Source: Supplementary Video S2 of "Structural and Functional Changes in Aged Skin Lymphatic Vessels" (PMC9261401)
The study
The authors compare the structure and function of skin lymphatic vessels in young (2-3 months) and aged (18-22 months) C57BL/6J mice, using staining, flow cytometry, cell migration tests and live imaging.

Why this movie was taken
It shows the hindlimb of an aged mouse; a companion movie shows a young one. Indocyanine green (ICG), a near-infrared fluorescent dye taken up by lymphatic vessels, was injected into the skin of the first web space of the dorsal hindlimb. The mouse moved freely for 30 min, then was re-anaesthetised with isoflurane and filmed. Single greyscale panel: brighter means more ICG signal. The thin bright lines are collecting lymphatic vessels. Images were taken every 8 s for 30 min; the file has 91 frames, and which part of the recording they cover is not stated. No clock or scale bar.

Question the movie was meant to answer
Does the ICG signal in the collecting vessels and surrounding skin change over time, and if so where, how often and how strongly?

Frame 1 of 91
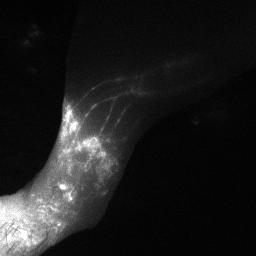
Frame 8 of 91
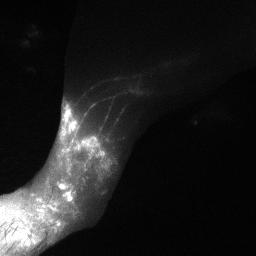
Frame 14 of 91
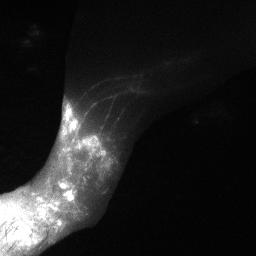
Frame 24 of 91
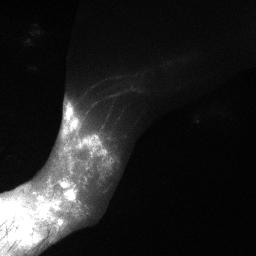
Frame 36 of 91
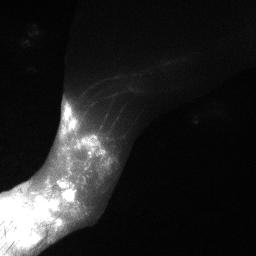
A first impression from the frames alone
Foot skin keeps gaining ICG while the collectors downstream lose it. Seen: the saturated foot area spreads steadily toward ankle and heel, while the lower long collector and the short vessels dim and are not refilled. Skin beside the collectors changes little, so a general change of illumination or focus explains this poorly. Known: a pumping collector should keep carrying dye from a loaded depot, and isoflurane can dampen lymphatic contraction. Inference: uptake or spread in the distal skin has become uncoupled from export, probably because dye loaded during free movement drains away and is poorly replaced at rest. Alternatives are dye spreading or leaking into tissue without entering collectors, and unquenching of concentrated ICG as it dilutes or binds albumin, which would brighten skin without new dye arriving. It is notable that a depot more than 30 min old is still expanding.

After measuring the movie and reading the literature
Dye brightens foot while lymph vessels dim
In the one aged-mouse movie, dyed foot skin keeps brightening for minutes while three of four leg lymph vessels fade clearly; in the one young-mouse movie the vessels fade too but the foot does not brighten over the same frames, so the two changes need not be linked.

Limits first. There is one aged and one young movie. The cause of the foot gain could not be tested: that needs a non-quenching tracer, dye mass, awake controls and more animals.

What is seen. The core observation holds. In the aged movie, unclipped foot pixels brighten to a median 1.35-1.55 times by frame 36, whatever their starting brightness, and 77-96% gain more than 20%. The matched young pixels stay at 0.95-1.01 times, and none gains 20%. Fine heel texture emerges progressively. The gain is confined to foot and heel; ankle skin rises only 4-9%, so 'toward the ankle' is overstated. Three of four aged collectors lose 31-58% of contrast by frames 31-40, and the upper long one 17%. Raw losses are smaller, 7-24%. Vessel width and debris sharpness do not change and off-vessel traces read near zero, so focus is not the reason. One short vessel partly recovers, and calf skin between vessels dims by about 15%.

What the control does. Three of three young collectors also dim, by 30-42%, without a foot gain by frame 36. Dimming therefore does not require foot build-up. I favour two processes: a settling transient after movement and positioning, for which the authors excluded the first 10 minutes, plus dye spread in this aged foot. The file's start time is unknown. The aged lower collector does fall to a lower plateau, 20% against 53-59% in young vessels, so a contribution from poor export remains possible.

What counts against my reading. The near-constant brightening factor and fairly uniform half-rise times fit unquenching, or scattered light from a brightening depot, about as well as a travelling front. The injected 0.15 mg/ml is above the optimum of about 20 ug/ml. The changing heel pattern and flat young foot argue for spread, but unquenching keeps about 25%. Young saturated area also grows late, 685 to 1208 px above 250.

Known or new. The source paper already reports dermal backflow and weak pumping, with one backflow value per mouse and no time course (Fig 3G). Transient versus steady transport is known in rat tail. What remains is a caution: in this file the lit limb area rises from 13.7 to 24.1% at one threshold but only 35.4 to 38.5% at another, so a single-frame area should state time and threshold. The published young-aged gap is larger than this and is not overturned. A modest result.

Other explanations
(a) Unquenching/albumin binding, with its scattered glow, as main cause of foot gain: about 25%, raised after a check. FOR: near-uniform factor across brightness bins; injected 0.15 mg/ml exceeds the about 20 ug/ml optimum, and plasma/BSA gives about 2.3x. AGAINST: young mouse, same nominal dose, shows none by frame 36; heel pattern changes. Not excluded.
(b) One linked process, failed export causing foot build-up: about 15%. FOR: trends coincide; lower aged collector falls furthest. AGAINST: young collectors dim without foot gain; upper aged collector nearly holds; ankle, where collectors begin, gains only 4-9%.
(c) Lamp, gain, focus or display: <5%. AGAINST: opposite signs within a frame; vessel widths and stage-debris sharpness constant; far background 4.1 -> 4.2. Clipping exaggerates the visible area.
(d) Drift or posture: about 5%. Limb and stage debris shift 2-4 px; vessel tracing followed it.
(e) Photobleaching of vessel dye: about 5%. AGAINST: upper aged vessel largely spared, young main partly recovers (22.6 -> 26.8), foot gains under the same light. FOR: calf skin also dims 12-15%.

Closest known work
Nearest opened: PMC9261401 (source, passages): static dermal backflow and weak pumping in aged limbs. What is left as new is only the time course within minutes, in one aged mouse.
PMC3744037 (opened, passages): rat tail ICG, transport higher 2-5 min after arrival then steady, parallel collectors unequal, ICG visible >2 weeks. Same transient idea; differs in timing from injection and no foot or depot growth.
PMC10495419 (opened, passages): ICG quenching and albumin brightening; supports rival (a).
PMC13568506 (opened, passages): isoflurane versus ketamine/dexdomitor alters rat collector amplitude and transport, depending on sex; frequency rose in females, so suppression is not uniform.
PMC13014830 (opened, passages): human pump failure precedes dermal backflow, over months.
PMC5454878 (opened, passages): review, aged rodent collectors weaker and leakier.
PMC3979858 (opened, passages): high-fat diet, collector dysfunction without dermal backflow.
PMC4149501, PMC5935665: search listing only, not opened.

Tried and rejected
Global gain/focus: rejected. Young movie as negative control for dimming: failed, it dims too. Draining front along collectors: no consistent distal-to-proximal order in kymographs. Pulse test by shuffling, 7 vessels x 3 windows: best are young main 3.9 frames (p=0.001) and aged short2 5.9 frames (p=0.003), both frames 21-end; after multiplying by 21 tests these are about 0.02 and 0.06, so aged rhythm is not established, and the other two young vessels also failed despite visible flicker. The test is weak, so no claim that aged pumping stopped or continued. Young 3.9 frames at 8 s is about 1.9/min, near the paper's 2.1 (3F by eye). 'Spread toward ankle': not supported beyond 4-9% by frame 36.

